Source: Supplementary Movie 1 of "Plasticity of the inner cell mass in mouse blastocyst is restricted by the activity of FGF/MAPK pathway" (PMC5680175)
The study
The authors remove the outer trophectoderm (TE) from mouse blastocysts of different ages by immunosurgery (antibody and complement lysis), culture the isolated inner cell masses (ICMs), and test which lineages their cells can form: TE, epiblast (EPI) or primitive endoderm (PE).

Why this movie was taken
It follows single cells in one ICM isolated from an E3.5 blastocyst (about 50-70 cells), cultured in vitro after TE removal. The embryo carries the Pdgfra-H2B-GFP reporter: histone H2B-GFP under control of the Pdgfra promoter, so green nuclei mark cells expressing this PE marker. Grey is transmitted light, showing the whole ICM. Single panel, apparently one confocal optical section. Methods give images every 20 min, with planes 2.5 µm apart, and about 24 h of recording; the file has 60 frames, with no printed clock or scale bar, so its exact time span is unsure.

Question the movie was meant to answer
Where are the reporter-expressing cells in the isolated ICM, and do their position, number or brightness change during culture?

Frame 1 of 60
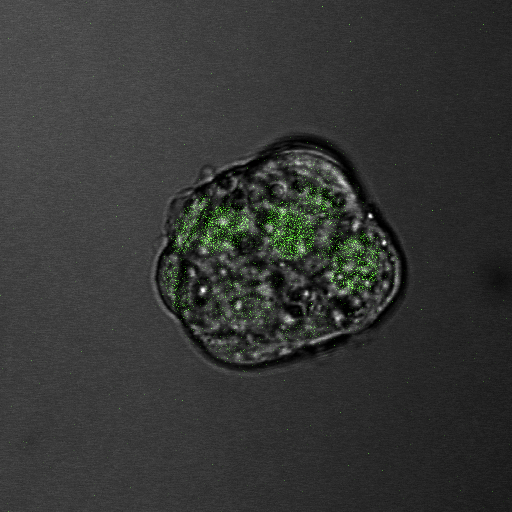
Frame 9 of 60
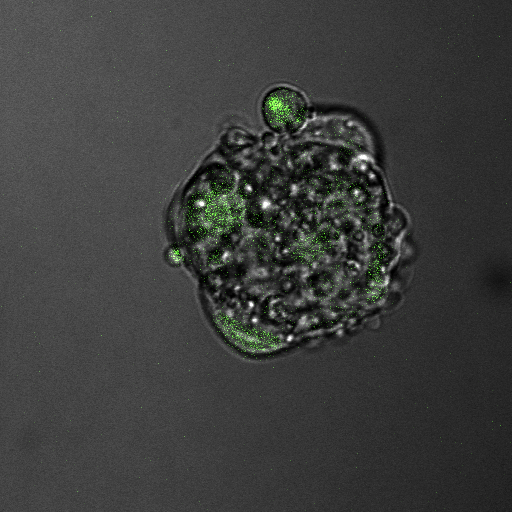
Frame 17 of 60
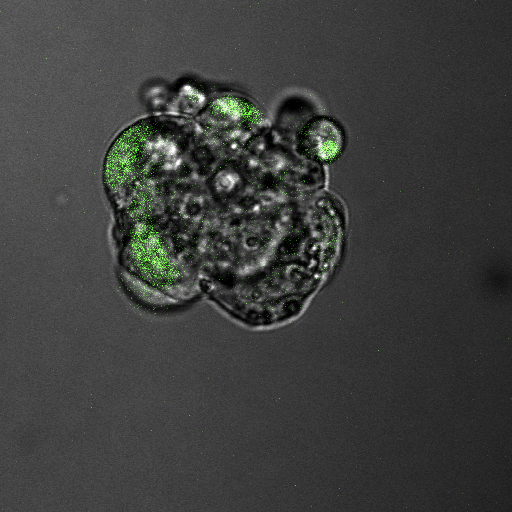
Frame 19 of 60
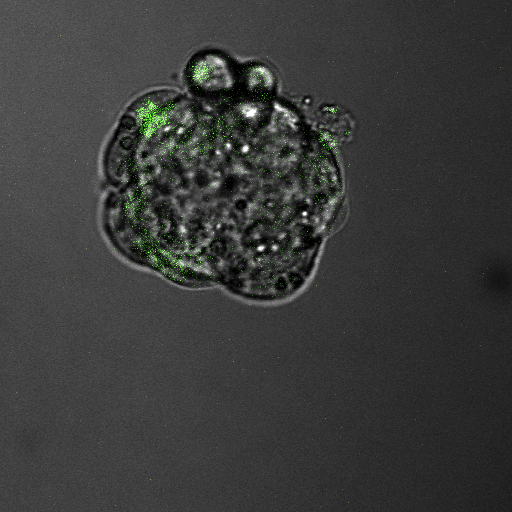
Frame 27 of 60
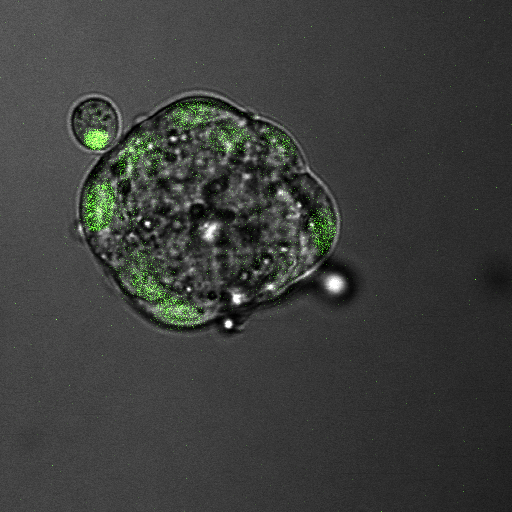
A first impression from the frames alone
The core loses reporter label hours before the surface layer fills with it. Seen: distinct deep H2B-GFP nuclei are present in frames 1-4 but mostly gone from this plane by about frames 11-19. The labelled margin then keeps filling from about frame 21 to frame 60, while the core stays low. Established: H2B-GFP is stable, so quick loss from the core is unlikely to be Pdgfra shutdown alone. Inference: if inner cells simply moved outward, core loss and surface gain should coincide. The delay suggests two processes: early exit or death of inner positive cells, then reporter activation or accumulation in cells already outside. Exposure to the medium, or a new apical surface, could promote PE identity in place. Rolling through one optical plane is the main confounder.

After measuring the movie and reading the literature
Inner marker fades early; outer marker builds later
In one slice of one stripped mouse inner cell mass, endoderm-marker signal leaves the middle early and the rim brightens over the following hours; the authors already counted the cell movements, deaths and switch-ons involved, and this slice cannot show that they happen in two separate phases.

The mouse inner cell mass at E3.5 holds intermixed future epiblast and primitive endoderm cells, which sort in culture into a core and an outer layer. The first reader saw label leave the core before the rim filled and inferred two processes.

What cannot be tested comes first. This is one plane of one ICM, with no second nuclear colour. No cell's route can be followed, and there is no second E3.5 movie.

The picture itself is right. Inner signal fell from 14.6 to about 6-7 by frames 8-15 and about 3 from frame 17; the rim rose from 4.5 to 24.3. In 12 of 12 measurement settings the core half-fell at frame 7-9 and the rim reached a quarter of its final rise at frame 22-26. Resampling keeps that order. Background was flat and total signal doubled, excluding bleaching.

The inference is weaker. The deep core holds at most two labelled objects in frames 1-9, and rolling changes the cells in view: successive early frames match at only 0.11-0.27, late ones at 0.37-0.64. The first tenth of the rim's rise is not securely later than the core's fall, and the share of label in the rim shifts only 1-4 frames later. At frames 16-18 the rim's gain about equals the core's loss (0.82-1.38). Other measurements favour a gap: almost no rim gain at frames 10-15, and a lasting match only at frames 23-24 in 10 of 12 settings. My simple simulation of outward movement plus growing signal also failed to reproduce the early gap, though it did delay the half-rise. Rolling and a real gap therefore both remain open. Bright compact bodies suggest deaths, of untraced origin.

The source paper already counts the ingredients in full stacks. Of 148 final endoderm cells, 65 began surface positive, 8 moved out positive, 24 switched on inside and 51 at the surface. Of 115 positive cells, 35 died and 7 were silenced. Death occurred in 17 of 17 ICMs and surface switch-on in 12 of 17. But 41% of dying cells were on the surface, against a purely inner clearance. Fig. S2 shows the same labelled ring and dark core at the end. The E4.5 movie starts with the shell formed.

The nearest outside study, PMC11906357, tracked isolated ICMs with a second colour and found only 3 of 181 cells switching on at the surface, which disagrees with the source on in-place activation.

Verdict: real in this slice, ingredients published, two phases unproven. Only the order is new, in one ICM. Interest is low.

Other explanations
Percentages: chance of being the main cause of the LAG.
1. Plane sampling by a rolling ICM sets the apparent gap: 40%. For: similarity only 0.11-0.27 in frames 1-33, 0-2 deep objects, total swinging -16%, +6%, -12%. Against: the core stays low for many frames while rolling continues, so the loss itself is real; the lag to shell-25% survives resampling of frame noise.
2. Smooth outward movement plus GFP build-up in the same committed cells: 30%. For: gain matches loss at frames 16-18; in PMC11906357 only 3 of 181 cells switched on at the surface. A simulation with movement plus growth gives shell-half at frames 18-30 (observed 33-36), against frame 9 with movement alone. Against: the same simulations give shell-25% at frames 10-12, but 23-26 was observed, so they do NOT reproduce the early gap; only 8 of 148 final PE cells in the source came from inner positive cells.
3. First reader's version, early exit or death, then in-place activation in outer negative cells: 25%. For: 51 of 148 final PE cells switched on at the surface and 35 of 115 positive cells died. Against: 24 of 148 switched on inside before moving; 41% of dying cells were on the surface, not inside; PMC11906357 finds switching rare; order in time untested.
4. Reporter shutdown inside: 5%; 7 of 115 cells in the source, and H2B-GFP is stable (established).
5. Bleaching or display scaling: <1%; background flat, total rises.

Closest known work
PMC5680175 (source, opened, large parts read): same ICMs, exit, death, silencing and activation counted in 17 ICMs; timing not plotted.
PMC11906357 (2025, opened, passages): nearest outside work. E3.5 isolated ICMs, Pdgfra-H2B-GFP plus ubiquitous H2B-mCherry, 158 PE and 131 EPI cells tracked radially in 8 ICMs. Same: positive cells end outside. Differs: 3 of 181 cells gained reporter at the surface and 2 of 93 lost it inside, against 51 of 148 and 7 of 115 in the source; starts at E3.5+3 h, tracked to E4.0.
PMC8896887 (2022, opened, passages): E3.75 isolated ICMs, same reporter; scattered cells sort to the surface.
Left as new: only the within-plane order, core loss before most rim gain, in 1 of 1 ICM. Returned by searches, not opened: PMC12621310, PMC6912163.

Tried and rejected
Bleaching or display change: rejected. Boundary and mask edge: order holds in 12 of 12 settings. Rotation registration to follow early cells: failed, so no lineage tracking. Simple movement-plus-growth simulation as a full account: fits the late half-rise roughly but not the early gap. Early-onset tests (shell-10%, own early half-rise, share of label): no secure delay at most boundaries. Segmentation merges touching nuclei and includes some debris; early masks include some attached blebs.

